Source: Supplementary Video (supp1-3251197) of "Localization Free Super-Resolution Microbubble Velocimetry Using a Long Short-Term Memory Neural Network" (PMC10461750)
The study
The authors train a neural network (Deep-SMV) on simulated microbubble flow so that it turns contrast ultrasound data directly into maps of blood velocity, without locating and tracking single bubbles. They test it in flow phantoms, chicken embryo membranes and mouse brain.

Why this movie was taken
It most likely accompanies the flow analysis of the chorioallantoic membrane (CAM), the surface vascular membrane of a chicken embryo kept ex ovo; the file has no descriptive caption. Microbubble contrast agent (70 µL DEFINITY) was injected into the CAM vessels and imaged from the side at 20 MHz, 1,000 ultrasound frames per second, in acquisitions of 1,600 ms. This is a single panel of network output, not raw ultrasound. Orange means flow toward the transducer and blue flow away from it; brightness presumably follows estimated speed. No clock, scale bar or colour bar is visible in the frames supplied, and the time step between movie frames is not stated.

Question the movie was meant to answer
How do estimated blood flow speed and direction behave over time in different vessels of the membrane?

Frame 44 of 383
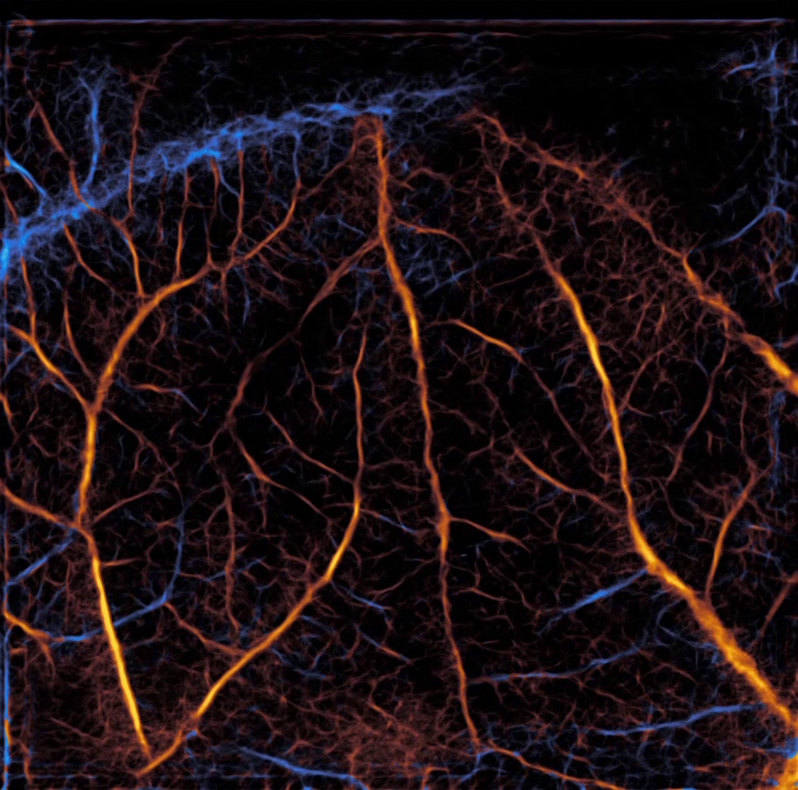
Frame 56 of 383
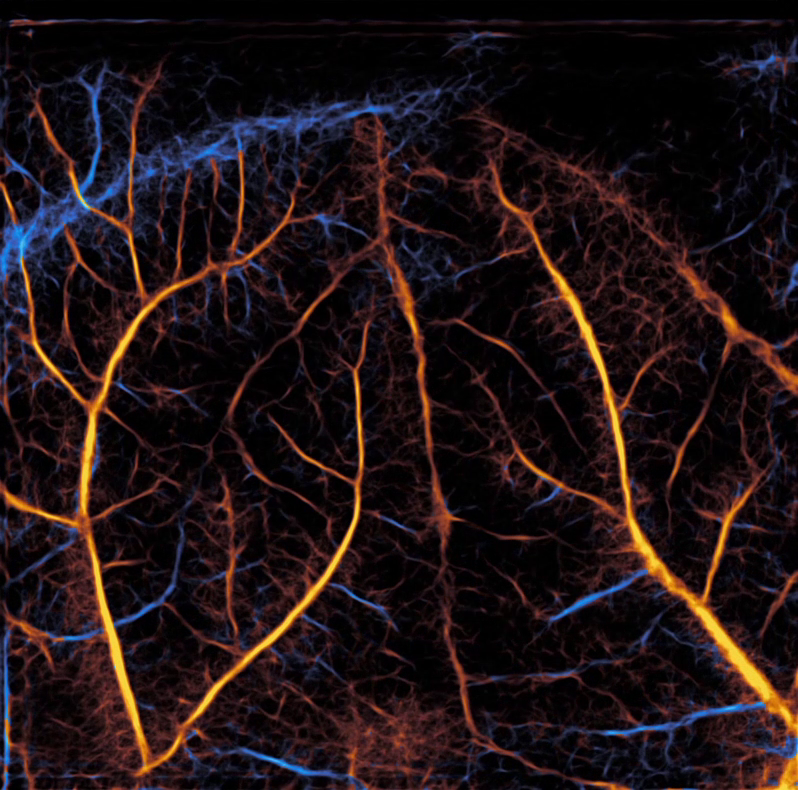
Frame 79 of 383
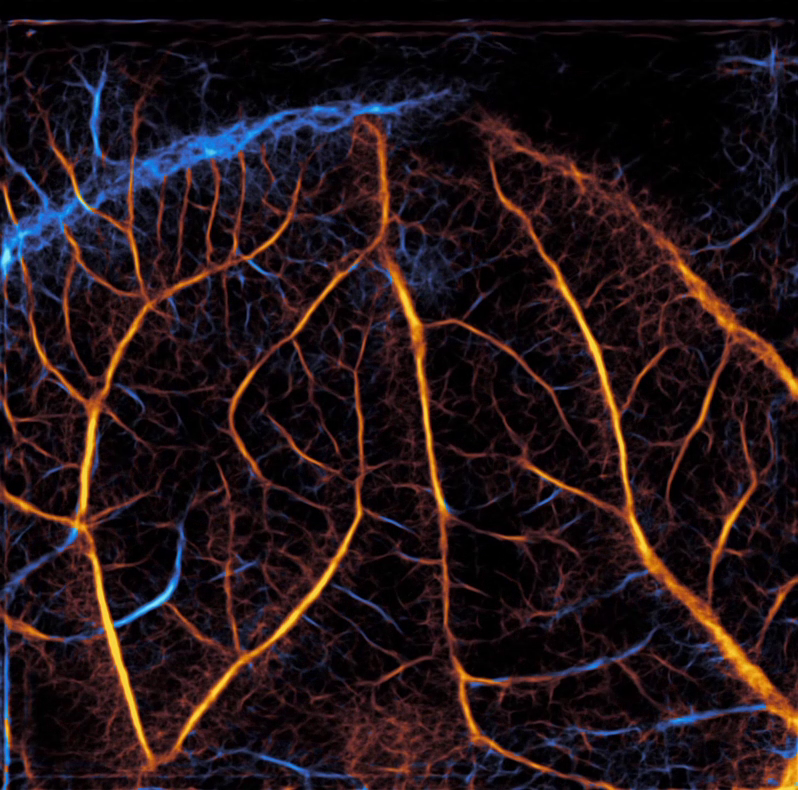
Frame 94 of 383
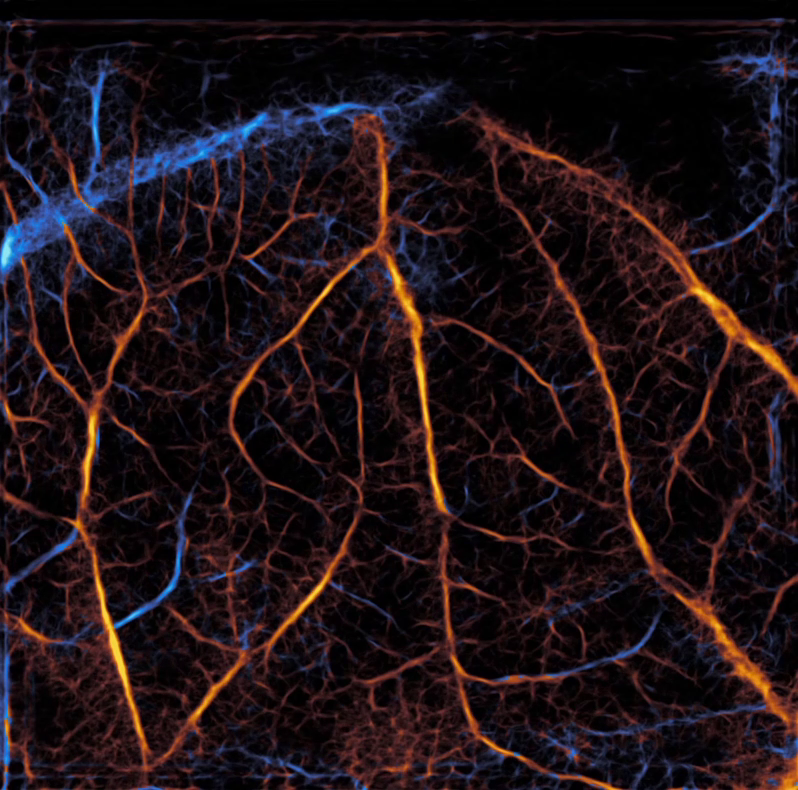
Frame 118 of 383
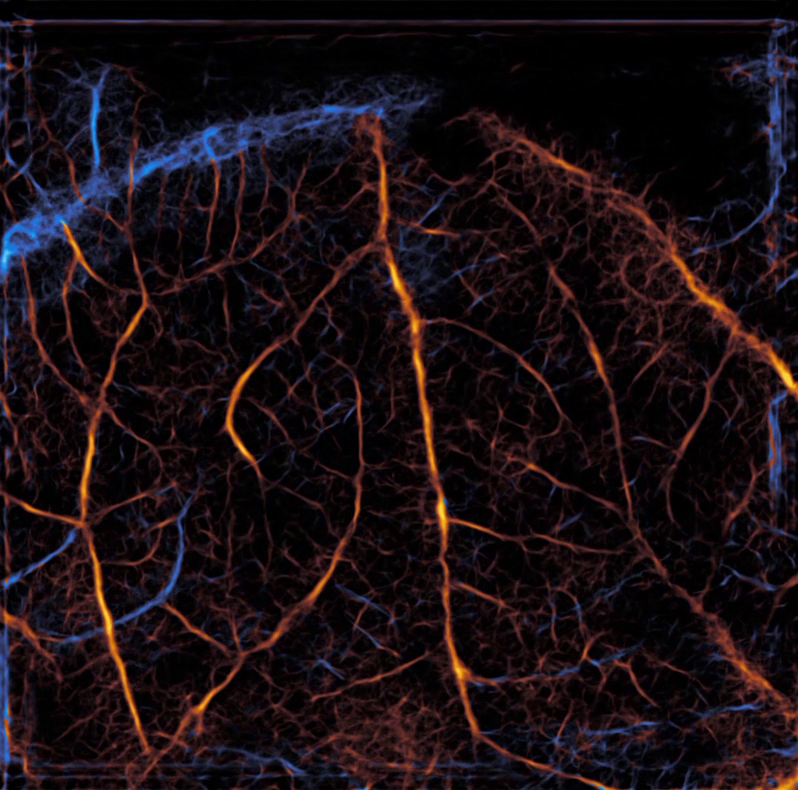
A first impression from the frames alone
The probable veins reach their slowest flow while the probable arteries surge, then speed up about a fifth of a beat later. On each beat the central trunk is near its minimum as the flanking trunks approach their plateau (frames 50-56, 152-153, 252-262, 360-361) and recovers afterwards. A venous pulse this clear is notable because capillary resistance and compliance usually damp it. A delayed forward pulse through a low-resistance plexus is one explanation. The minimum during arterial filling also fits two others: arteries expanding in a shared tissue layer and squeezing neighbouring veins, or rhythmic back-pressure from the atrium. The movie cannot separate them.

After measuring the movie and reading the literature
Vein flow lags artery flow each beat
In one recording of a chick embryo's outer membrane, blood in the veins pulses about a fifth to a quarter of a heartbeat behind the arteries, so veins are slowest while arteries surge, and the source paper already plots this delay.

No test available here settles the cause; only the timing is firm.

The timing first. Two vascular trees interlace in this chick membrane and pulse at different times. Nine arterial segments move together. All 16 probable venous segments lag them, and so do 45 of 48 segment-beats when the lag is searched freely in both directions. The mean venous flow is slowest at frames 50, 150, 248 and 357, on the arterial upstroke, and follows the arterial waveform by 22 frames of a 103-frame beat, roughly 90 ms at the inferred frame step. Minima fall near the upstroke in 56 of 64 segment-beats. The split follows anatomy, which a display-gain change cannot produce, and the authors' Doppler trace shows the same pulse in one vein. This is one embryo and under four beats; the segments are connected, and apart from two author-labelled vessels their identity is my assignment.

The reader treats 'slowest while arteries surge' as something needing its own explanation. It does not: a vein lagging by about a quarter beat must be near its minimum there. A delayed, scaled arterial trace describes 93% of the variance of the mean vein.

On mechanism the reader's caution holds. A pulse passed forward through a compliant plexus is the simplest account, and I give it a little over half. Relative pulsatility falls from tributaries to trunk and arch, as damping predicts and back-pressure does not; but absolute amplitude does not fall significantly, brighter vessels show smaller relative pulses, and the order of lags is only suggestive (p=0.09). Distance to visible arteries does not predict lag or size, but injected squeezing showed that this test has little power. One result speaks for squeezing or back-pressure: an inverted in-phase term improves the fit of the central trunk (0.74 to 0.84) and is negative in 4 of 4 trunk segments, though in only 10 of 16 veins overall. Vein diameter, pressure or an ECG would be needed.

None of this makes the finding new. The paper states the phase delay between feeding and draining vessels, plots it for these two trunks in Fig. 6, and shows the venous trough on the arterial rise in Fig. 5i. Similar lags are known in retina. What remains is a count, the timing of the minimum, and a doubt: the authors read the delay as the time bubbles need to cross the capillaries, whereas a lag in velocity more likely reflects transmission of pressure and stored volume. That doubt rests on general haemodynamics, not on a measurement here.

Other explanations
1. Arteries squeezing neighbouring veins: main cause 0.15, some contribution 0.35. FOR: adding an inverted in-phase arterial term raises the trunk fit from 0.74 to 0.84; the term is negative in 4 of 4 trunk segments and in 3 of 3 trunk beat windows. AGAINST: over all veins it is negative in 10 of 16, zero in 1, positive in 5, and adds nothing to the mean vein (0.932 to 0.933). Arterial rate of change alone explains 0.66. Venous wall motion was negligible in an optical image of another CAM (PMC4696805). Distance to the nearest artery does not predict lag (31 components, rho 0.07) or amplitude (rho -0.01), but this test is weak: injected squeezing of 0.05-0.1 moved mainly the nearest bin by 0.02-0.05 beat, similar to the effect of changing the mask, and looser masks gave rho 0.37 for lag (noise included) and 0.36 for amplitude.
2. Rhythmic back-pressure from the atrium: 0.25. It predicts stronger, earlier pulsation toward the heart. Relative amplitude and lag point the other way, but the first may be display scaling and the second is not significant. The wave could cross the field in 1-2 frames (inference), below my timing scatter.
3. Network, gain or smoothing artefact: 0.03; opposed by two anatomical phases and Doppler.
4. Wrong artery/vein assignment: 0.02 for the two author-labelled trunks; higher for small branches.

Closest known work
Nearest: PMC10461750 (source, opened), same recording or same field and the same artery-vein pair, delay stated and plotted. Left over here: the count across 16 venous segments, timing of the minimum, and a doubt about the transit reading.
PMC4696805 (opened): ex ovo CAM arteries pulse in width, venous wall motion negligible; no venous velocity timing in the parts read.
PMC11182162 (opened): human retinal arteriole-venule peak delay 2.7% of the cycle in controls, 10.7% with carotid-cavernous fistula, where venule flow falls during systole. Same kind of lag, other bed and cause.
PMC7214844 (opened): most small human cortical veins pulse; they lag the sagittal sinus by 59 ms, and the authors think transmission through capillaries less likely. Same rivals; different bed.
PMC13607996 (opened): umbilical cord model, arteries compress the vein in antiphase; precedent for squeezing.
PMC6303259 (opened): CAM capillary anatomy; no arteriovenous pulse timing in the passages read.

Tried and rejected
In-phase or inverted arterial copy without delay: R2 near 0 for the mean vein. Arterial rate of change alone: 0.66. Low-pass filter without delay: 0.88. My first lag search allowed only 0-49 frames and so forced positive lags; a check repeats it without that limit and group lags hold. My first reading that distance to arteries argues strongly against squeezing is withdrawn: injection showed low power. My first reading that falling pulsatility shows downstream damping is weakened: absolute amplitude does not fall significantly. Faint plexus background (+17 frames) not used: its pixels carry a spread of phases. Frame differences jump every 30 frames, probably video key frames. Checks (after decoding), 8 and 11 failed and gave no measurements.

